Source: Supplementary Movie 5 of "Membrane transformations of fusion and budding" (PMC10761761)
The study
The authors review live super-resolution (STED) imaging of vesicle exocytosis and endocytosis in bovine adrenal chromaffin cells in primary culture, and discuss how the membrane changes shape and what drives it.

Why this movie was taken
It follows one small stretch of plasma membrane at the cell bottom in a single XZ plane (side view). The cell interior is above the membrane; a thin layer of bath solution and the coverslip lie below. Cells in this series were stimulated with a 1-s depolarization. Green: PH-G, a fluorescent PH domain that binds PtdIns(4,5)P2 and labels the cytosol-facing leaflet of the plasma membrane, and can spread into membrane joined to it. Red: Atto 532 (A532), a cell-impermeant dye in the bath that marks spaces it can enter. Panels: green at top, red in the middle, both merged at the bottom. Frame width 1.6 µm; played in real time; no clock printed and the exact frame interval is not given.

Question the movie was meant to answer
How do the shape and size of the labelled membrane and the distribution of the bath dye change, if at all, over time at this site?

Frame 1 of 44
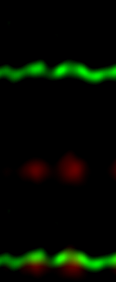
The chromaffin cell's basal plasma membrane is the surface where dense-core vesicles fuse to release catecholamines and where membrane is retrieved by endocytosis. PH-G binds PtdIns(4,5)P2 on the cytosolic leaflet, so it outlines this membrane and can spread into any fused vesicle or pit continuous with it. A532 cannot cross membranes, so it fills only spaces open to the bath. Known work from these cells shows that depolarization opens calcium channels, and calcium then triggers both fusion and endocytosis. Fused vesicles may keep an Ω-shape, shrink, enlarge or close their pore, while flat membrane can also be pulled inward into new pits. Following both labels together tests which of these shape changes happens here, and whether the enclosed space stays open to the bath.

At this moment the membrane is a gently wavy, nearly continuous sheet, with no PH-G-lined Ω-profile or detached vesicle in the cytosol. It arches inward in two shallow humps, and A532 pools beneath them, where the cell probably sits farther from the coverslip. At the crest of the larger hump, A532 reaches slightly into the PH-G layer, which is dimmer there. That could be a small dye-filled indentation, or simply blur from limited axial resolution.

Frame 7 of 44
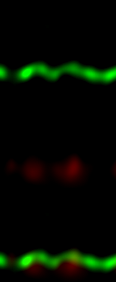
The plasma membrane is still being reshaped only gently: its shallow inward folds shift and sharpen, but none has become an Ω-profile or pinched off. The larger hump becomes more peaked, rising from about 45 to nearly 90 nm above the neighbouring sheet, then its crest rounds again as A532 forms a narrower upward projection into the dimmer PH-G there. The edge of this projection moves by only tens of nanometres, well within the axial resolution of this method (about 150–200 nm, PMC9237132), so a small bath-connected indentation and blur still cannot be told apart, and no neck is resolved.

PH-G also redistributes along the sheet. It builds up on the outer flank of the smaller hump while the stretch beyond fades almost to a gap, where a faint A532 spot appears. The dim stretch between the humps, by contrast, fills in by the end. A tear is unlikely, since no dye spreads into the cytosol. Probably the membrane is tilting or slipping out of this thin XZ plane, or PtdIns(4,5)P2 is being locally redistributed; a tiny dye-filled pit at the gap is also possible. Cortical actin beneath the membrane could drive such undulations, but it is not labelled here.

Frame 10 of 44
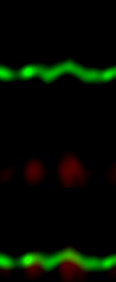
The larger inward fold is rising again into a low, tent-like peak, but only back to the height it reached a few frames earlier: about 90 nm above the neighbouring sheet, a gain of roughly 20–30 nm. A532 follows it, forming a taller though not wider pool continuous with the bath, so the enclosed space remains open. PH-G now runs unbroken over the crest, where it had been dim, which weakens the case for a separate small pit there and favours bending of the whole sheet. In these cells, flat membrane can pass through a Λ shape before becoming an Ω-profile, probably under pulling force from actin and dynamin (PMC9237132). This could be such a beginning, but because an equally high peak here relaxed, the ordinary undulation of this sheet explains it at least as well.

On the outer flank of the smaller hump, PH-G stays concentrated, while the neighbouring gap partly refills and its faint A532 lies at or below the sheet. That recovery supports membrane shifting relative to the imaging plane or local probe redistribution, rather than a tear.

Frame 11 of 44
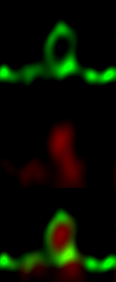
A vesicle has most likely just fused with the plasma membrane, opening its lumen to the bath. Within one frame, a PH-G-lined Ω-like profile, about 330 nm from wall to wall and 570 nm tall (the height exaggerated by axial blur), stands in the cytosol above the larger fold, its lumen containing A532. Dye entering through a fusion pore while PH-G spreads from plasma membrane into vesicle membrane would explain why both labels appear together.

This weakens my earlier suggestion that the tent was starting an endocytic pit, since no Λ-to-Ω intermediates appear; in a companion recording from the same authors, inward folding of flat membrane took tens of frames. The tent may instead have been membrane drawn toward an unlabelled docked vesicle, or unrelated. Inward folding faster than the frame interval remains possible. So does a profile slipping into the plane, because the flanking sheet also changes more in this step than in any before.

PH-G is brightest at the base and no pore is resolved, but A532 runs from lumen to bath, favouring a narrow or out-of-plane pore. The pointed top may reflect cytoskeletal pulling. PH-G has dimmed beside the base and over the smaller hump, perhaps partly through spread into the new profile.

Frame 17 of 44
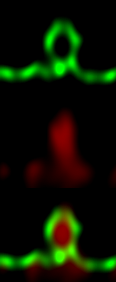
The Ω-profile persists, neither collapsing into the plasma membrane nor pinching off, and is beginning to broaden. Its PH-G walls move apart by roughly a tenth, to about 370 nm, most clearly at the upper shoulders as the pointed top blunts, while its height and the dark lumen between the walls change little. Its persistence over these frames makes a profile merely drifting through the plane less likely.

Both labels are still filling it. A532 brightens modestly in the centre but spreads upward into the tip, so the total dye in the profile rises by about three-quarters, and it stays continuous with the bath; the pore is therefore probably open. In other work from these cells, closure is recognised when trapped dye bleaches without replacement while PH-G persists (PMC9237132); that is not seen here.

PH-G strengthens along both side walls, consistent with continued diffusion from the plasma membrane or local PtdIns(4,5)P2 enrichment. At the base, its oblique patch resolves into a compact spot and a strand running into the flanking membrane. The dimmer notch between them could be the neck, though no pore is clearly resolved, and dynamin or actin constriction there is only a guess.

The neighbouring sheet gaps briefly, then refills, again arguing against a tear.

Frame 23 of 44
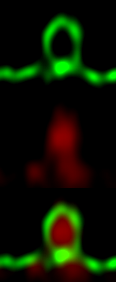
The Ω-profile is enlarging rather than shrinking into the plasma membrane. It grows from about 370 to 430 nm wide and gains roughly 70 nm in height, mostly in the first half of this interval, then holds near its new size as the pointed top rounds. Membranes stretch only a few percent before rupturing, so extra membrane probably flows in through the neck. Pulling by actin could draw it in; pressure is a poor candidate, because in these cells osmotic pressure is found to squeeze a fused profile inward (PMC8931529) and so would oppose its growth. No second compartment is seen joining. A wider part of the profile sliding into the plane could also contribute.

The base spot and strand merge into one broad PH-G patch that later compacts under the middle of the lumen, so the notch I suggested as the neck was probably not a stable pore. PH-G now spans the base while adjoining membrane dims, which could reflect a narrowing neck or local PtdIns(4,5)P2 enrichment. Closure is not shown: A532 still fills the lumen without fading and appears linked to the bath, although blur could bridge a closed pore.

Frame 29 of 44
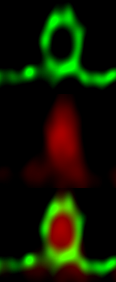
The Ω-profile is still enlarging, now mainly by being drawn deeper into the cytosol. It gains roughly 80–120 nm in height as the top lengthens into an uneven peak, and about 40 nm in width. Growth strongest toward the tip fits local pulling better than uniform pressure across the membrane; cortical actin is a likely source but is unlabelled here. A faint A532 spike rises from the tip first, then PH-G follows as two prongs with dye between and above them, perhaps a narrow, bath-filled extension. Thin spikes at the tips of growing endocytic profiles in these cells have been attributed to pulling (PMC9237132). A second compartment joining, out-of-plane membrane or axial blur could look similar.

A532 brightens in the lumen and its total in the profile rises by more than half, so a sealed, bleaching compartment is not supported. The compact PH-G patch spreads into a band across the base, brightest off-centre, which weakens the idea of progressive neck narrowing, though the pore remains unresolved. PH-G gathers into a spot in the neighbouring sheet and dims between it and the base, probably through redistribution or tilt; no new vesicle is seen there.

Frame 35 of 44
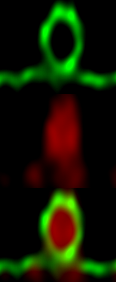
The Ω-profile keeps growing for the first few frames and then levels off. It gains a further 60–70 nm in height by mid-interval and widens slightly, to nearly 500 nm, after which its size holds; its tip now reaches the edge of the imaged area, so further extension there would be missed. Its lower body tapers toward the plasma membrane. The PH-G band across the base compacts into an oblique patch on one side, and the opposite side dims. This revives the possibility of neck narrowing, perhaps by dynamin, although tilt of an off-centre neck could look the same.

A532 in the middle of the lumen brightens briefly, then fades by roughly a fifth and becomes more even, while dye in the bath nearby does not fade in parallel. Over the same frames A532 extends further into the tip, and the total in the profile rises by about 15%. The central fade is therefore better explained by dye redistributing within a taller profile than by bleaching behind a closed pore, and dye still links lumen to bath.

At the tip, the two PH-G prongs merge into one cap and then reappear, which weakens my suggestion of a stable narrow extension. The PH-G spot in the neighbouring sheet also spreads out into a strand, so it was probably transient probe or membrane redistribution, not a new vesicle.

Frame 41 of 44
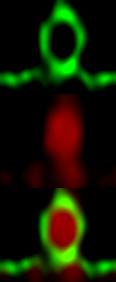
The Ω-profile has stopped growing within the imaged area and stays attached to the plasma membrane, its main lumen nearly constant in size while its base and tip are remodelled; the tip touches the edge of the view, so a small further extension cannot be excluded. PH-G at the base first thickens into a broad patch, then shifts back toward one side. The flanking membrane on that side now slopes up to the base as a thin strand, with A532 beneath, as if the sheet is being drawn inward with the profile. On the other side, the PH-G link nearly disappears and then partly refills, so it was not lasting detachment.

A532 in the middle of the lumen brightens by about a fifth, undoing its earlier fade, and the dye column running to the bath brightens too. Trapped dye could not recover in this way without exchange, so an open pore is favoured, although blur or a small shift of the profile within the plane could contribute. PH-G build-up at the base alone therefore does not establish neck closure.

At the tip, the prongs merge, split once more and give way to a thick, pointed PH-G cap, probably membrane narrowing under local pulling or tilting out of plane.

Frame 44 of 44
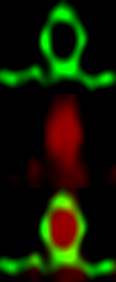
The Ω-profile ends the movie enlarged and still attached to the plasma membrane, with neither collapse nor pinching off. Its lumen and outline hardly change, so inward extension has stalled. The PH-G tip dims slightly at the panel edge, a shift of no more than about 30 nm, too small to show whether any pulling there has eased.

PH-G at the base spreads from one side into an even band and thickens along one wall, again favouring redistribution of probe or membrane over progressive constriction. A532 stays bright in the lumen while the dye column at and beneath the base dims by up to a quarter. A narrower or tilted neck could contribute, but without luminal fading closure is not shown. The pore itself is never resolved.

In the flanking sheet, PH-G gathers on a small dye-backed hump beside a dim link, probably a local fold.

Overall, the sequence best fits fusion followed by enlargement of a persistent Ω-profile, with membrane probably added through the neck; rapid infolding or out-of-plane movement remains possible.

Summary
In chromaffin cells, calcium entry makes dense-core vesicles fuse with the plasma membrane, and the resulting Ω-profile may shrink, close or enlarge. Times are given by frame because no interval is known; related recordings used 26–200 ms per frame (PMC9237132), so the movie may span roughly 1–9 s.

In frames 1–10 the basal membrane only undulated, twice rising into a tent less than 100 nm high over a bath-connected A532 pool. Within one frame (10 to 11), a PH-G-lined, A532-filled Ω-profile stood there, about 330 nm from wall to wall. Vesicle fusion is the likeliest cause, with bath dye entering and PH-G spreading through the new pore. The profile broadened slightly and went on filling with both labels to frame 17, enlarged quickly by frame 20, paused to about frame 25, then grew again until about frame 33, reaching nearly 500 nm wide. It ended attached and dye-filled (frame 44), having neither collapsed nor visibly pinched off.

Other work from these cells describes such "enlarge fusion" with a narrow pore that reduces release (PMC9444071), and finds that the cell's osmotic pressure squeezes Ω-profiles (PMC8931529). Enlargement therefore probably needs added membrane and an active force.

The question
The movie answers this partly. The shape and size changes are clear: nearly flat membrane (frames 1–10), abrupt appearance of an Ω-profile (frame 11), slight broadening (to 17), growth in two bouts (17–20 and 25–33), then little further enlargement (to 44), although the tip reaches the panel edge. Wall-to-wall width rose by about half and height by about a third. A532 entered with the profile, and its total within it nearly quadrupled as the lumen grew. The central fade by frame 35 came while total dye was rising, and reversed by frame 41, so closure is not supported and continued access to the bath is likely. In a companion recording of pore closure, by contrast, luminal dye fell to background within about 15 frames while PH-G persisted.

The pore is never resolved, and blur could bridge a closed neck. Fusion is inferred from the abrupt appearance, since no vesicle cargo was labelled. Very fast infolding, or membrane moving into the single XZ plane, is not excluded.

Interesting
1. The membrane tented at the future site just before the profile appeared (frame 10). A docked vesicle might have been drawing it inward. Confidence is low, because an equally high peak there (frames 4–6) relaxed. Labelling vesicle cargo or membrane, and comparing tenting at fusion and non-fusion sites, would test this.

2. The profile grew in both width and depth, with a pause between two bouts, and in the second bout it lengthened most toward a pointed or pronged tip. Cortical actin may pull there against the cell's squeezing pressure, while widening needs membrane supplied through the neck. Confidence is high for growth in both directions and low for actin. Imaging actin alongside PH-G, acutely disrupting it, and varying osmolarity would help separate pulling from pressure.

3. PH-G repeatedly gathered, shifted and spread at the base without sustained loss of dye access. PtdIns(4,5)P2 may concentrate at the neck and recruit dynamin, or folded membrane may overlap there. Confidence is high for the redistribution and low for its cause. A general membrane marker with PH-G would distinguish lipid enrichment from extra membrane, and labelled or inhibited dynamin would test constriction.

